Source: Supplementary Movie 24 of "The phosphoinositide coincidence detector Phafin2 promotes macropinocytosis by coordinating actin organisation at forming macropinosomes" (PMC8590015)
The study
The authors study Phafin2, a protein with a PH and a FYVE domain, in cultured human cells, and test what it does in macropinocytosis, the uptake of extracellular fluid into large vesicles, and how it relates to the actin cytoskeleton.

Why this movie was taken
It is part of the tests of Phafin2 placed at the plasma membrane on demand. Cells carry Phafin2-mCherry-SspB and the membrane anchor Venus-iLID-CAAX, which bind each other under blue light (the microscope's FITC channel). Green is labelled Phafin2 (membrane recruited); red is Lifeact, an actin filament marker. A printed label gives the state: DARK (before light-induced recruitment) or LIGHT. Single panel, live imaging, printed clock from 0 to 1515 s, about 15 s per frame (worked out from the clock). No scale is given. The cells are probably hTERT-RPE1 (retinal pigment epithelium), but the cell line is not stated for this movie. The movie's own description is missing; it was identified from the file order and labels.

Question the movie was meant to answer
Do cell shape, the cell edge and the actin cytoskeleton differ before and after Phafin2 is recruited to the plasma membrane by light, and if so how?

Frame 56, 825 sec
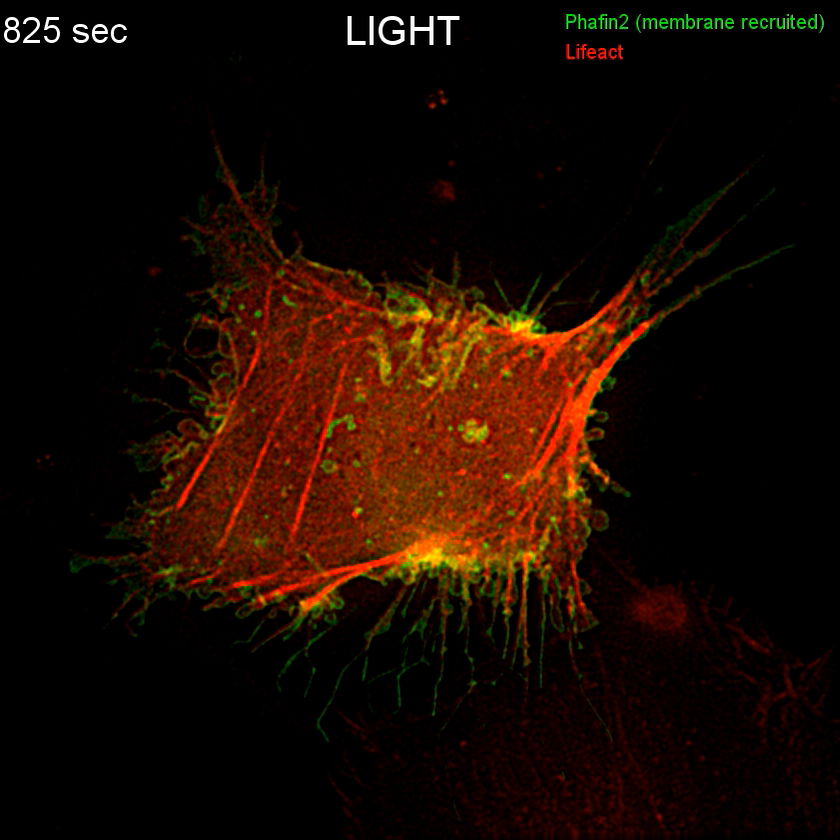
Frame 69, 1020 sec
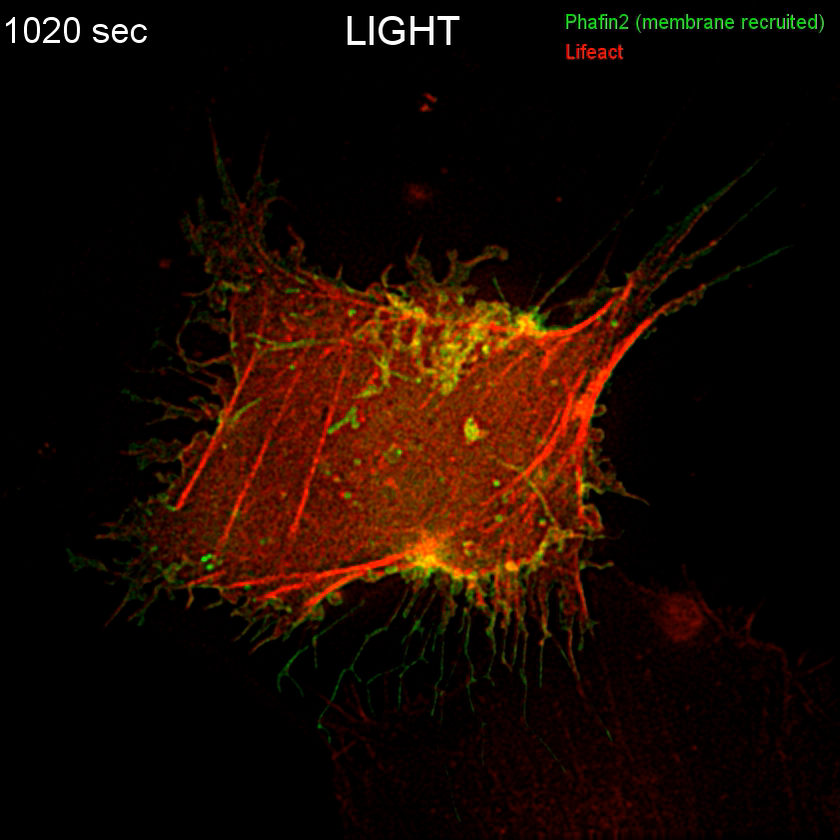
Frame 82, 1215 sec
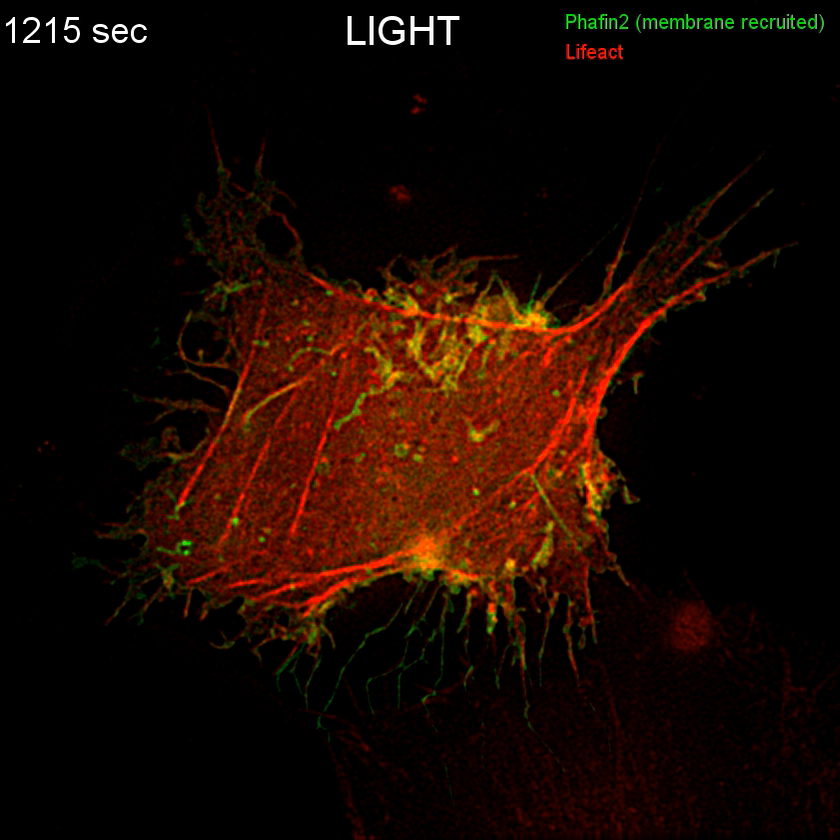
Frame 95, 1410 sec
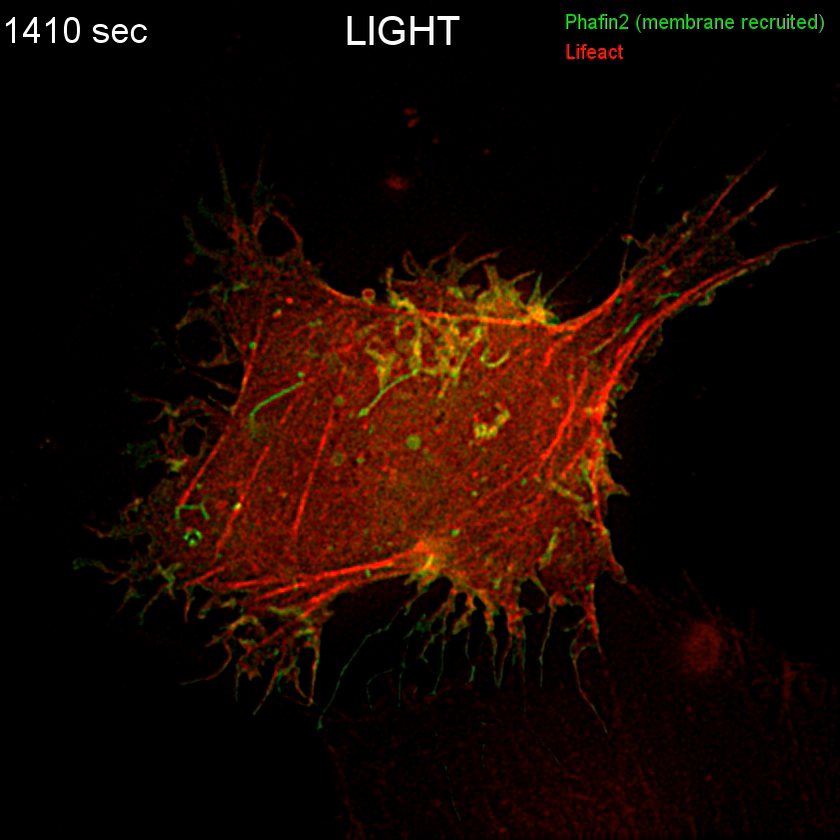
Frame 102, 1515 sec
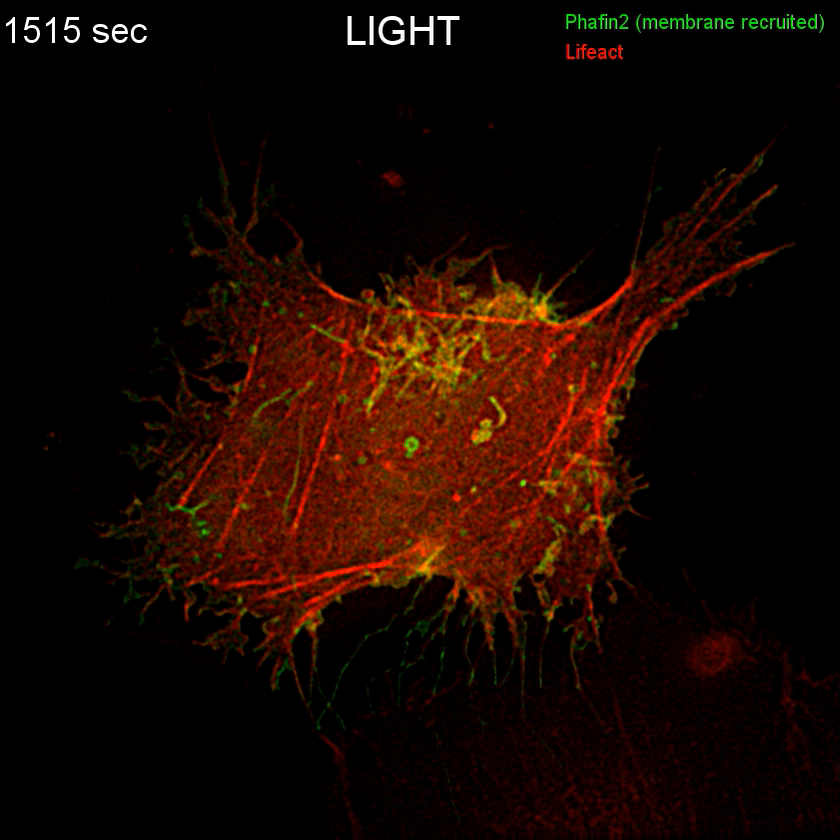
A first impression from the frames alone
Round blebs are replaced by crooked, branched, actin-containing fingers while Phafin2 is still at the membrane. Seen: Lifeact-poor round lobes dominate by 495 s, but between about 825 and 1020 s antler-like fingers with Lifeact inside a Phafin2-lined membrane largely replace them. Lifeact at the left rim recovers (summary) though light and Phafin2 outline remain. Known: blebs normally retract as a round cortex reforms. Inference: the cell adapts, either by actin filling and deforming blebs instead of retracting them, or by switching to branched assembly at former bleb sites. The kinked, forked shape is unlike ordinary straight filopodia. It suggests two phases of response rather than a steady weakening of the cortex.

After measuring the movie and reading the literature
Blebs fade in one cell despite membrane Phafin2
In one of one cell filmed long enough under light, the bubble-like blebs triggered by pulling Phafin2 to the membrane became rare after about 9 to 14 minutes on the two edges counted, while crooked actin-containing fingers became prominent; a second cell, treated with a drug instead of light, kept blebbing.

The tests that would settle cause are missing: there is no light-only cell, no second light movie long enough, and no myosin, ezrin or Arp2/3 test. What follows describes one cell.

When light brings Phafin2 to the membrane, this cell shrinks and its edge breaks into round blebs, as the paper reports. The first reader saw that the blebs do not last, and that is right on both edges counted. In a shuffled, label-hidden count the left edge had 5.4 blebs per frame over frames 27-57 and 0.25 over frames 62-97; the right flank went from 3.7 to 1.4, switching 10 to 15 frames later. Different times at different edges make a splice or display change unlikely.

Lifeact in left protrusions rises from 0.23 to 0.34 of interior level (0.38 in DARK). Top and bottom recover later, and the right flank hardly recovers. Bleb loss and actin recovery are therefore not tightly coupled everywhere. Phafin2 stays enriched, at 0.56 to 1.00 of interior level against 0.20 to 0.27 in DARK, but absolute green falls by a third and the left rim dims faster than the interior. A weakening dose remains possible.

That blebs become branched fingers is only partly supported. At the bottom, late fingers lie on bleb-phase fibres (0.89, above 50 of 50 shifted controls). On the left the match is borderline (0.63, highest control 0.61), and against DARK fibres neither edge passes. By eye, left fingers end on fixed tips present during blebbing, while lobes collapse and neighbouring fibres thicken. Forks existed already, so they do not show branched assembly. One right lobe does fill with Lifeact and gain a tip, and new needles appear. Sampling at 15 s cannot give the share of each route.

The one other testable cell, recruited with rapamycin, still blebs about 1000 s later. Movie 22 is too short. Most shrinkage was over by frame 37, 20 frames before left blebs stopped, so the end of retraction alone does not time the switch.

The best account, at about even odds, is that blebbing runs down and ordinary actin protrusion resumes, partly along old fibres. Switches between blebs and actin-driven protrusions are known. What remains new is the timing in one cell, visible in the movie but not described in the parts of the paper I read. Many cells imaged for 30 minutes, with light-only controls and a second pulse, would test it.

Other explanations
1. Blebs fill with actin and deform into fingers (about 18% as the main route). For: 1 lobe followed at the right does this, frames 64-70. Against: on the left, lobes collapse while neighbouring fibres thicken. 15 s sampling cannot follow most blebs, so the share is unknown.
2. Phafin2 drive weakens through bleaching or partial loss from the membrane (about 20%). For: absolute green falls by about a third, and the left bright rim falls faster than the interior between frames 37 and 61; bleb folds doubling the membrane could explain that, untested. Against: protrusion to interior ratio stays at 0.56-1.00, well above DARK 0.20-0.27; the interior also contains membrane, so this ratio is imperfect.
3. Light damage or general decline (about 9%). Against only weakly: the neighbour, with Lifeact and no evident Phafin2, shows no blebs by eye in the overview frames; it was not measured, and it is not a matched control.
4. Scaling, focus, drift or splice (about 3%). Against: registration shifts of the left crop are 3 px or less, frame-to-frame change is steady, and the edges switch at different times.

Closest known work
Nearest: PMC3989058 (opened passages, review): cells switch between blebs and actin-driven protrusions, within moments for Walker carcinosarcoma cells on different adhesion. Same kind of switch; here it is a different trigger, unchanged substrate, and fingers in place of lamellipodia.
PMC2994655 (opened passages): weaker membrane-cortex attachment in zebrafish progenitors gives more blebs at the expense of filopodia and lamellipodia. Same trade-off, not timed after an acute trigger.
PMC4072770 (opened passages): Arp2/3 inhibition gives blebs and pseudopods with weak cortex coupling; no timed recovery.
PMC8590015 (source, opened): same cell; blebs, retraction and one bleb re-coated with actin, not the late phase.
PMC4632591, PMC7007555 (search abstracts only): cortex reformation retracts blebs; pressure shifts Dictyostelium to blebs.
Left as new: only the timing of bleb loss during continued Phafin2 recruitment, in 1 cell.

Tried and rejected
Automatic ring scoring failed its positive control. The first sector script gave no output, rewritten in a check. Overlap with the DARK fibre map was not specific at either margin and counts against a DARK-stage origin being shown. Large dark holes on the left were not counted as blebs: they are gaps ringed by membrane with empty background inside. Complete loss of Phafin2 from the membrane is not supported, but partial loss remains open.

